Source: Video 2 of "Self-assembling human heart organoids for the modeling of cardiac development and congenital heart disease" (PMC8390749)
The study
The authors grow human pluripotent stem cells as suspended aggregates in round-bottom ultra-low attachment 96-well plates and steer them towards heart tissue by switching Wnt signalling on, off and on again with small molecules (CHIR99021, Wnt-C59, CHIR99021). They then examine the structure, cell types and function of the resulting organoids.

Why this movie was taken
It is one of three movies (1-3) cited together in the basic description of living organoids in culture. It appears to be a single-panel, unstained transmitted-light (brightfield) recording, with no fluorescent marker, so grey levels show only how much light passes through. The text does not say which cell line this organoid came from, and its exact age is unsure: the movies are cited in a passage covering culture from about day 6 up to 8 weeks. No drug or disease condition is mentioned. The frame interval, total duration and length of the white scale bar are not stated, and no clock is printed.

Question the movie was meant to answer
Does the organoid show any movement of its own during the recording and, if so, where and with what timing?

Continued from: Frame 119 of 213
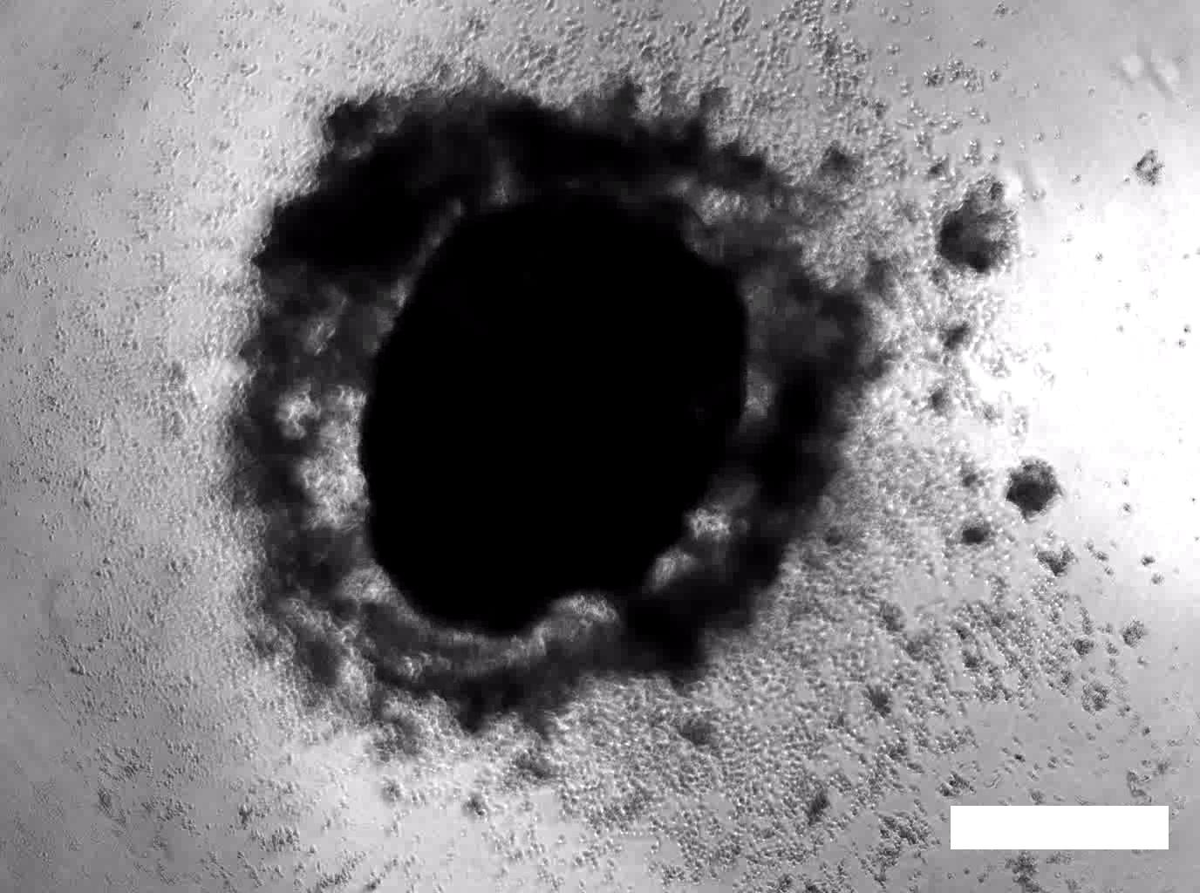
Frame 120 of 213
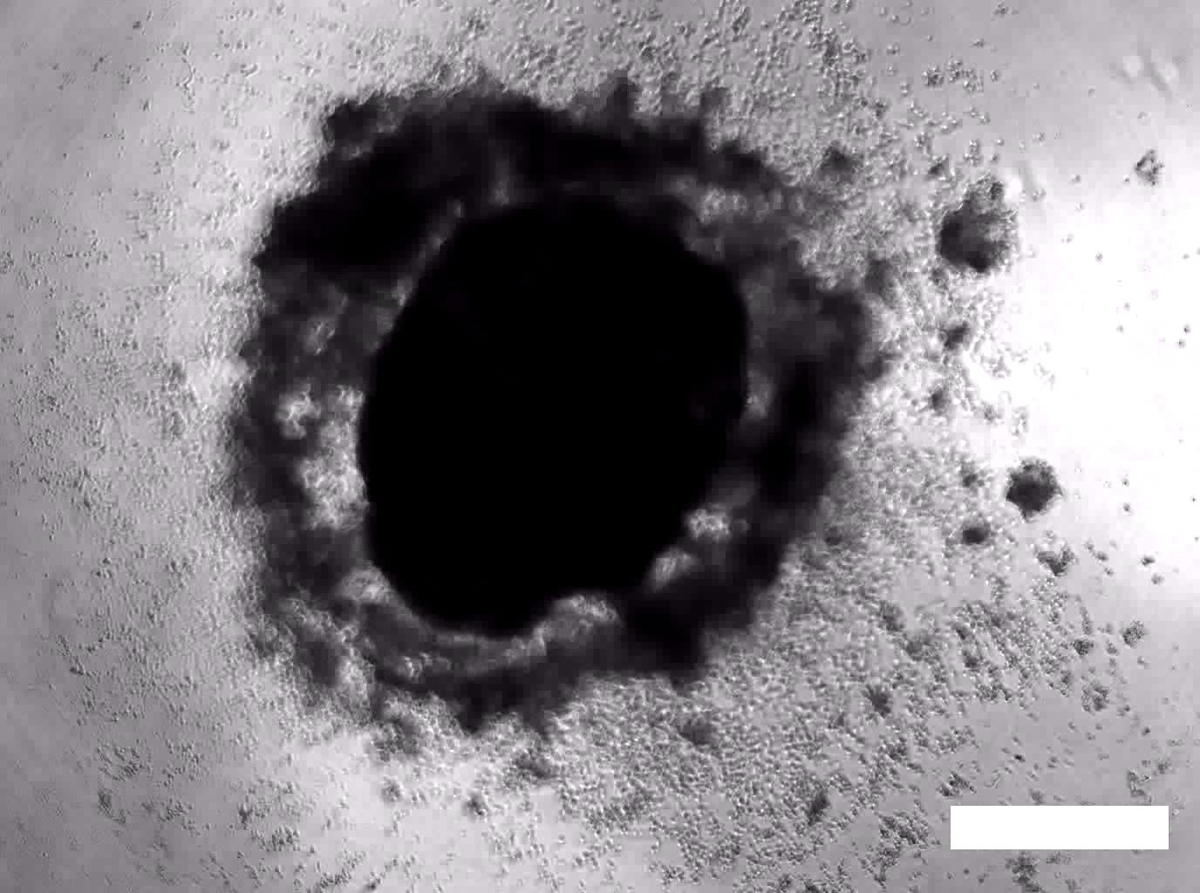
The organoid's contraction shifts from one side to the other rather than simply holding. From frame 119 to frame 120 the shoulder of the cluster-facing flank stays at its greatest inward shift, while the opposite flank already springs most of the way back out. The end under the thickest collar pulls clearly inward in the same step, completing the last part of the stroke. The overall lightening of the image at frame 120 is a change in image tone, but the collar-side movement is real: that border shifts against loose cells that stay put, as it does late in other beats.

So different parts of the tissue are in different phases, some relaxing as others reach peak. This could come from excitation reaching the collar side later, or from longer-lasting contraction or heavier load there. In human cardiomyocytes, calcium entry during the action potential plateau helps sustain force until reuptake and extrusion bring calcium down, so regional differences in plateau or calcium handling would also fit. The surface alone cannot separate these.

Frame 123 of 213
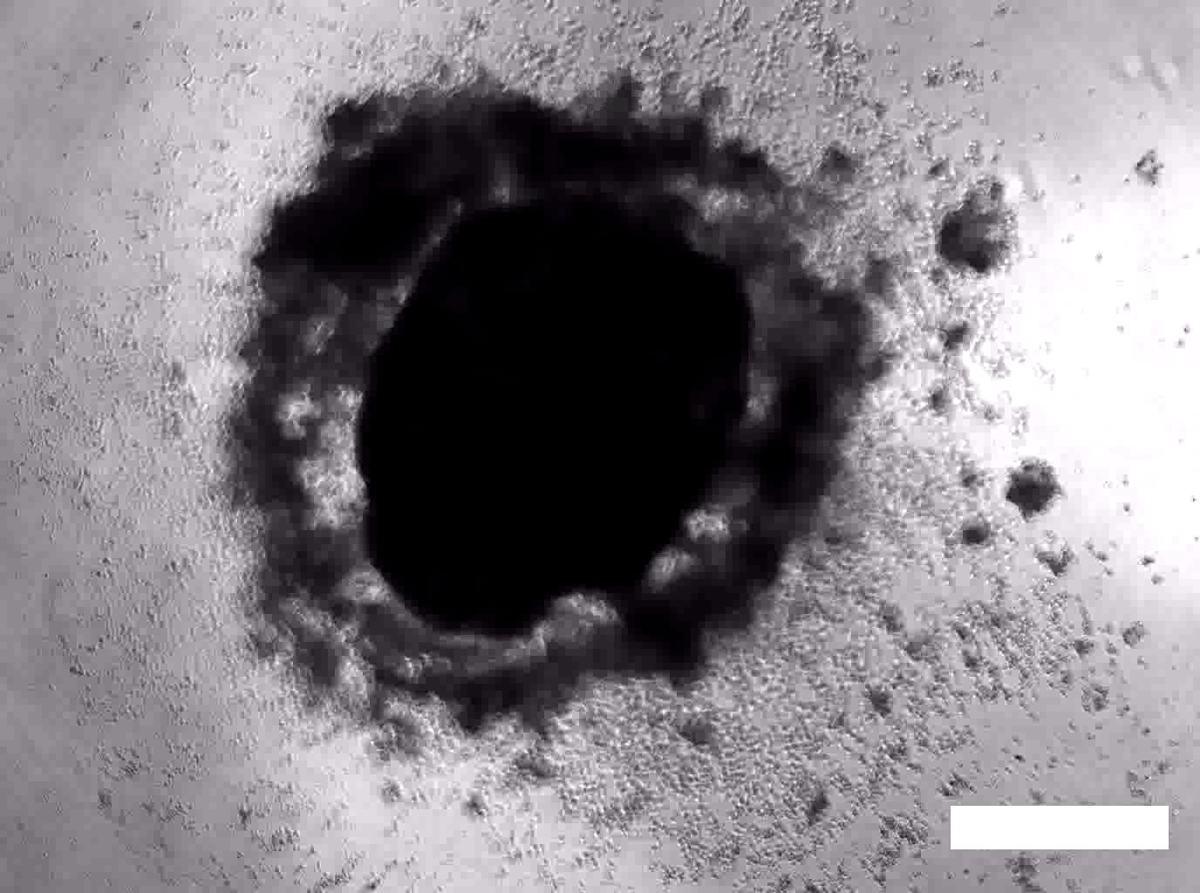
The organoid is relaxing on the side that contracted last. The shoulder of the cluster-facing flank moves back outward, mostly after frame 121, and by frame 123 about three quarters of its inward shift is gone and the lighter gap beside it has narrowed. The end under the thickest collar eases outward alongside it, and the slight bulge between the indentation and the cluster-facing flank sinks back. The opposite flank finished its return by frame 121. Loose cells stay in place, so this is again a change in tissue shape rather than drift.

The outward return takes longer than the inward stroke, which was mostly over within two frames. That asymmetry is typical of heart muscle: calcium release is abrupt, whereas reuptake and extrusion, followed by cross-bridge detachment, take longer. Immature human stem-cell cardiomyocytes have slower calcium transients and less SERCA than adult ones (PMC4055054), which could prolong relaxation. Here the shape alone cannot separate slow calcium removal from sluggish elastic recoil of the tissue and its collar.

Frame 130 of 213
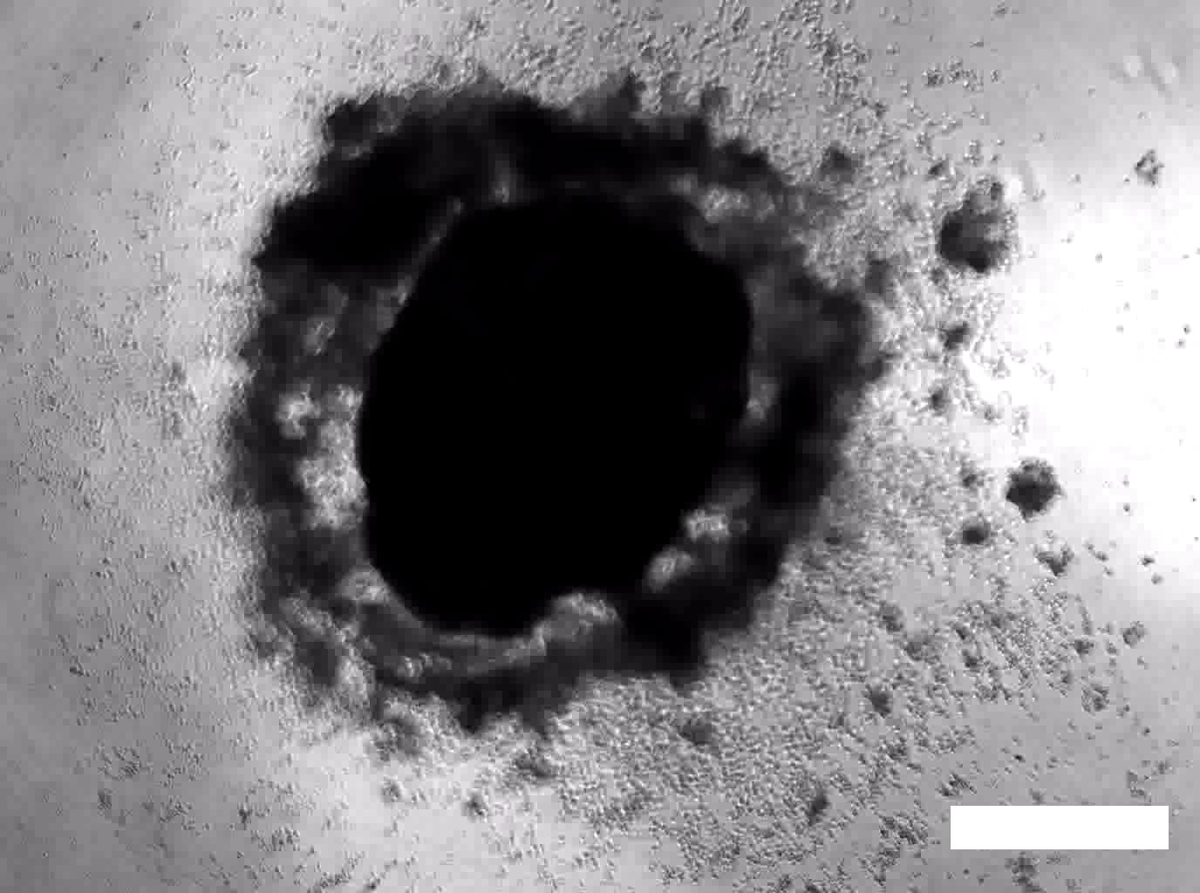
The organoid is resting again between beats. By frame 130 the cluster-facing flank has its full, angular shoulder, and the opposite flank, indentation and loose cells hold still. The shoulder was still about a quarter short of its resting place at frame 123 and has recovered this remainder by frame 130, so relaxation has a small tail after its main phase. Its timing cannot be read, because compression nearly repeats the same picture between these frames.

During this pause the cardiomyocytes' cytosolic calcium is probably low and their cross-bridges mostly detached, while calcium release channels recover and pacemaker-like cells depolarise toward threshold. The tail could reflect the last calcium being removed or viscous recoil of matrix and collar; unstained tissue cannot tell them apart. If the interval of 18 to 19 frames holds, the tissue should pull inward around frames 136 to 138, so stillness at frame 130 is what that rhythm predicts.

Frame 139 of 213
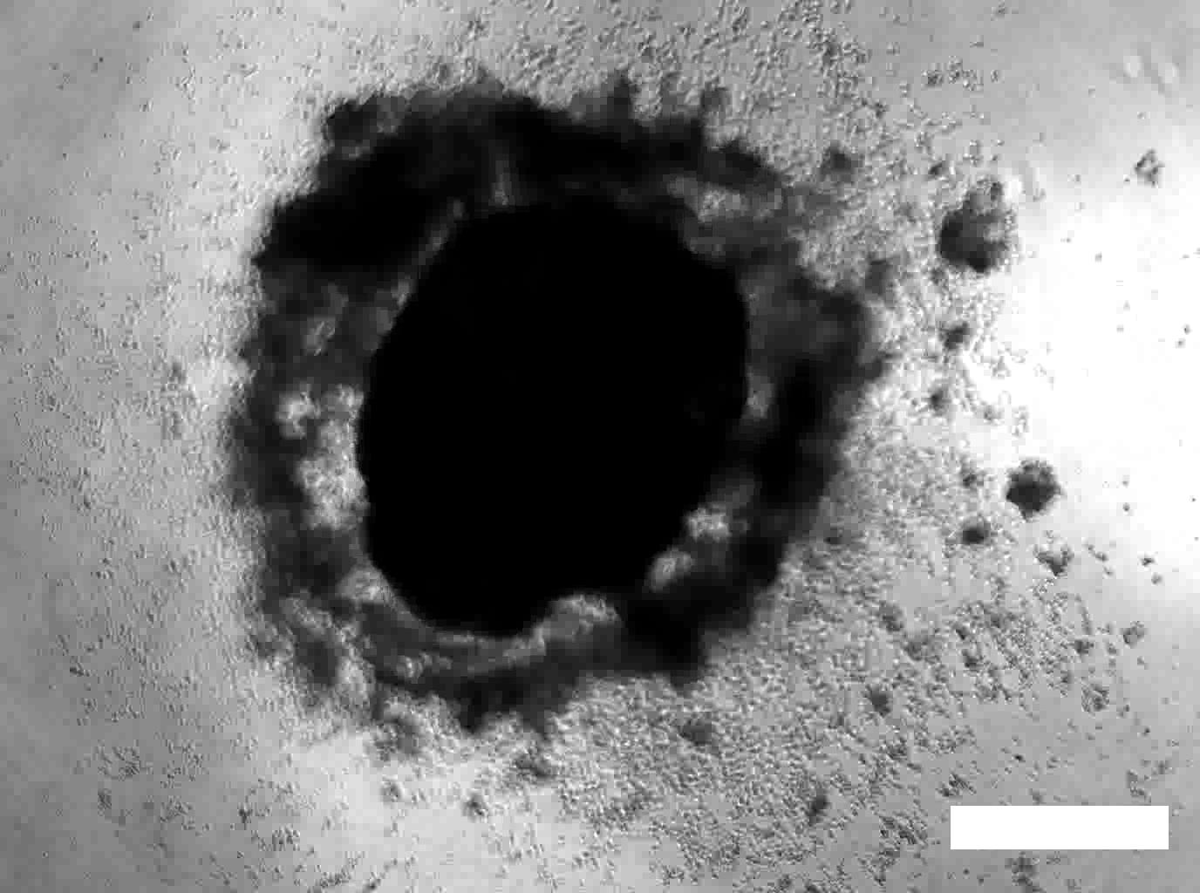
The organoid contracts again when its rhythm predicted. The part of the cluster-facing flank nearer the indentation starts to draw in at frame 136, and by frame 137 the opposite flank is at its greatest inward shift while the shoulder is already well in. By frame 139 the opposite flank has returned to rest, whereas the shoulder is at its peak, blunter and with a wider lighter gap, and the end under the thickest collar is also clearly pulled in. The border between indentation and cluster-facing flank bulges slightly outward. Loose cells hold still.

This beat begins about 18 to 19 frames after the previous one, so the interval is unchanged. Such regular timing fits an intrinsic pacemaker: cardiomyocytes probably reach threshold spontaneously, then calcium release and gap-junction coupling recruit the same muscle. The repeated order, with the opposite flank early and brief and the collar side late, suggests a consistent path of activation or a consistent pattern of stiffness and load.

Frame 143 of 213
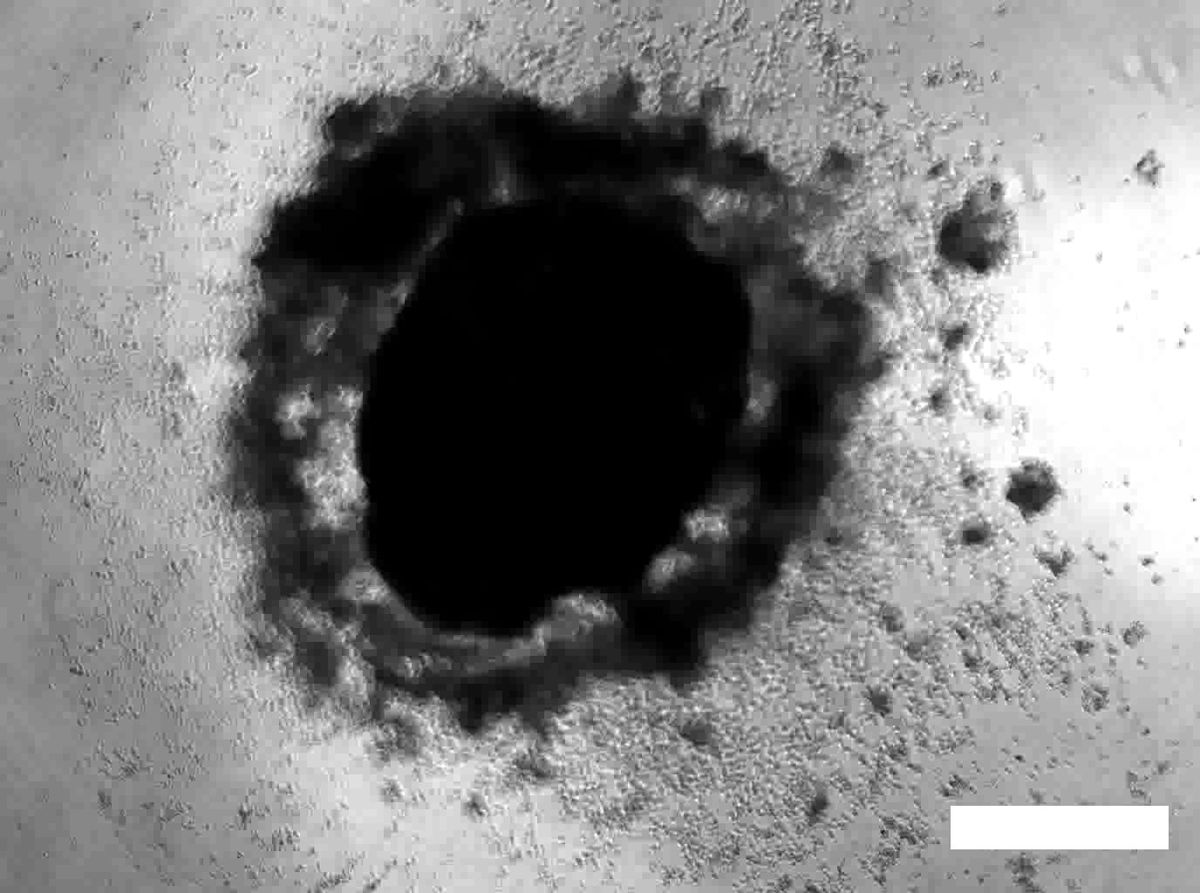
The organoid is relaxing from the contraction seen at frame 139. The shoulder of the cluster-facing flank eases outward in small steps, beginning by frame 140, and by frame 143 most of its shift is gone and the lighter gap beside it is narrower. No further inward pull follows frame 139 on that flank, so shortening there was at its peak. The outward return again takes about four frames, like the previous beat, and is slower than the inward stroke.

The end under the thickest collar moves back over the same frames, by more than half as much as the shoulder, so this side relaxes together. The opposite flank was already back by frame 139 and stays still, as do the loose cells.

Cardiomyocytes are probably lowering cytosolic calcium by reuptake and extrusion, so that cross-bridges detach and stretched matrix restores tissue length. The similar recovery in successive beats suggests that this process is consistent, but unstained tissue cannot show calcium directly.

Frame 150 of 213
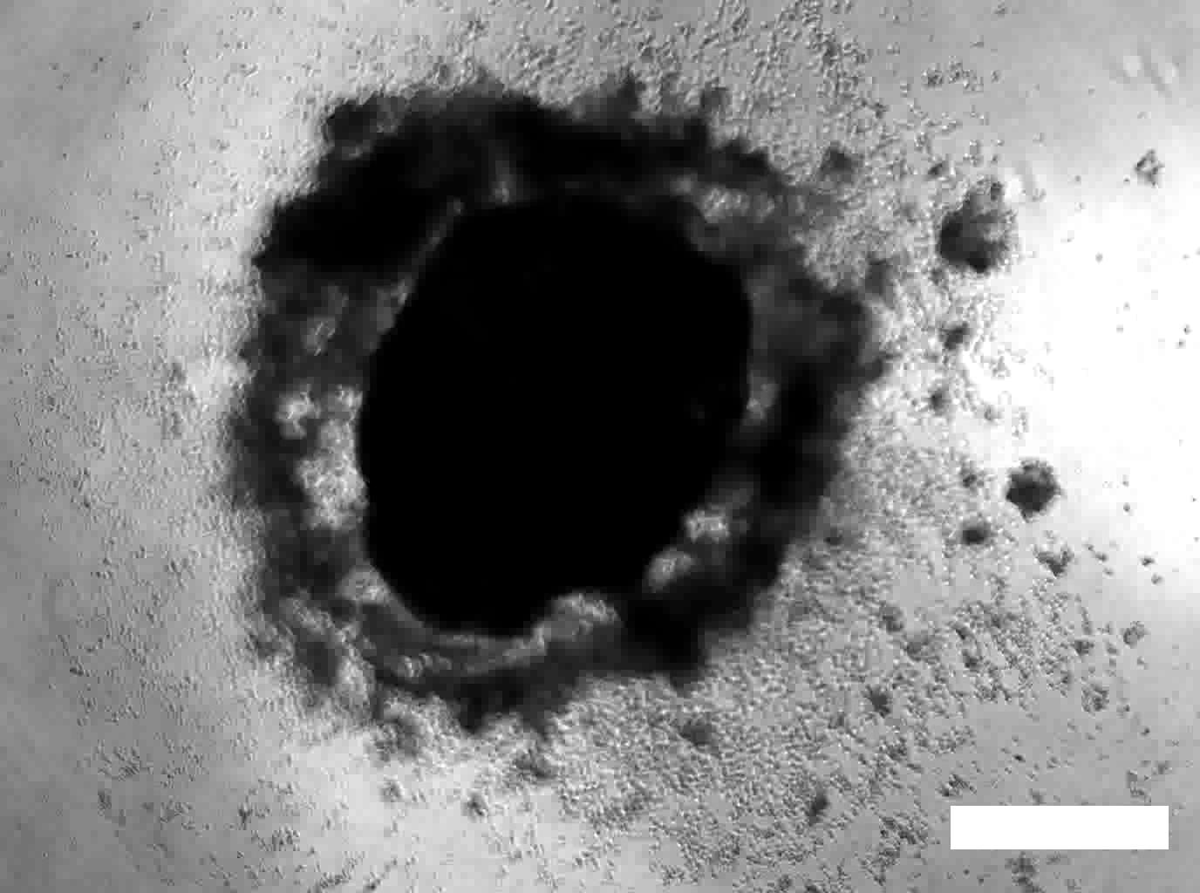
The organoid is back in its resting phase. From frame 143 to frame 150 the flank facing the detached clusters keeps its full shoulder, and the lighter gap beside it hardly changes. The indentation, the opposite flank and the end under the thickest collar also stay put. Most of the relaxation was therefore over by frame 143, about four frames after the peak at the shoulder, and only a slight remainder disappears afterwards. No smaller extra twitch is seen, although compression nearly repeats some of these frames and could hide a very small one.

A clean return to rest suggests that the cardiomyocytes bring calcium low enough between beats for cross-bridges to detach, rather than carrying leftover tension into the next cycle. Pacemaker-like cells are probably depolarising toward threshold meanwhile, which brightfield cannot show. If the interval of 18 to 19 frames holds, the tissue should begin to draw inward again around frames 154 to 156, so this stillness fits the rhythm without yet testing it.

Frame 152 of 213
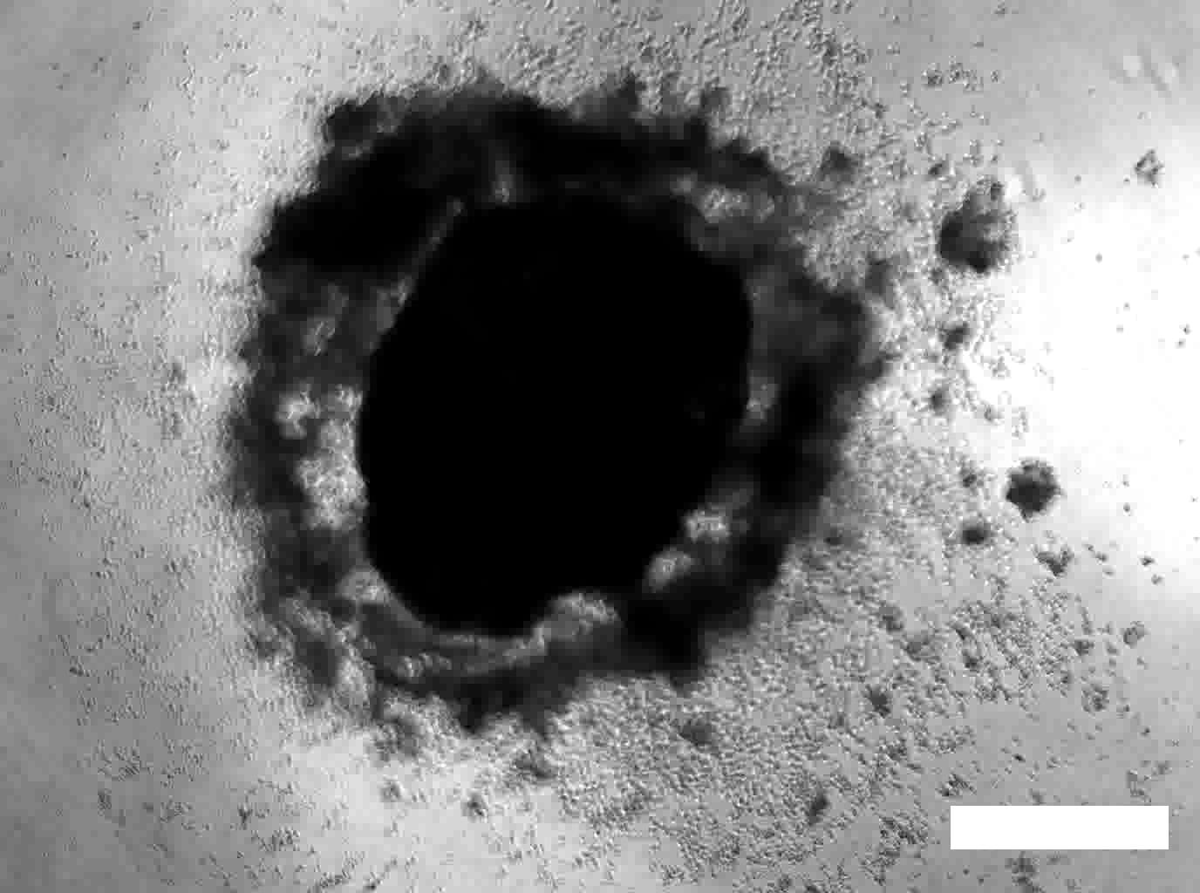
The organoid is still at rest between beats. From frame 150 to frame 152 the flank facing the detached clusters keeps its full shoulder, and the lighter gap beside it does not widen. The indentation, opposite flank and loose cells hold their places too. The border under the thickest collar looks slightly softer, but it does not clearly shift, so I would not read that as contraction.

The tissue has now been near its resting length for about nine frames, with no early or partial twitch reaching the edge. This fits cardiomyocytes waiting on a regular trigger, probably with low cytosolic calcium and membrane potential drifting toward threshold in pacemaker-like cells, neither of which unstained tissue can show. The next beat is not yet due, so this stillness agrees with the predicted inward pull around frames 154 to 156 without testing it.

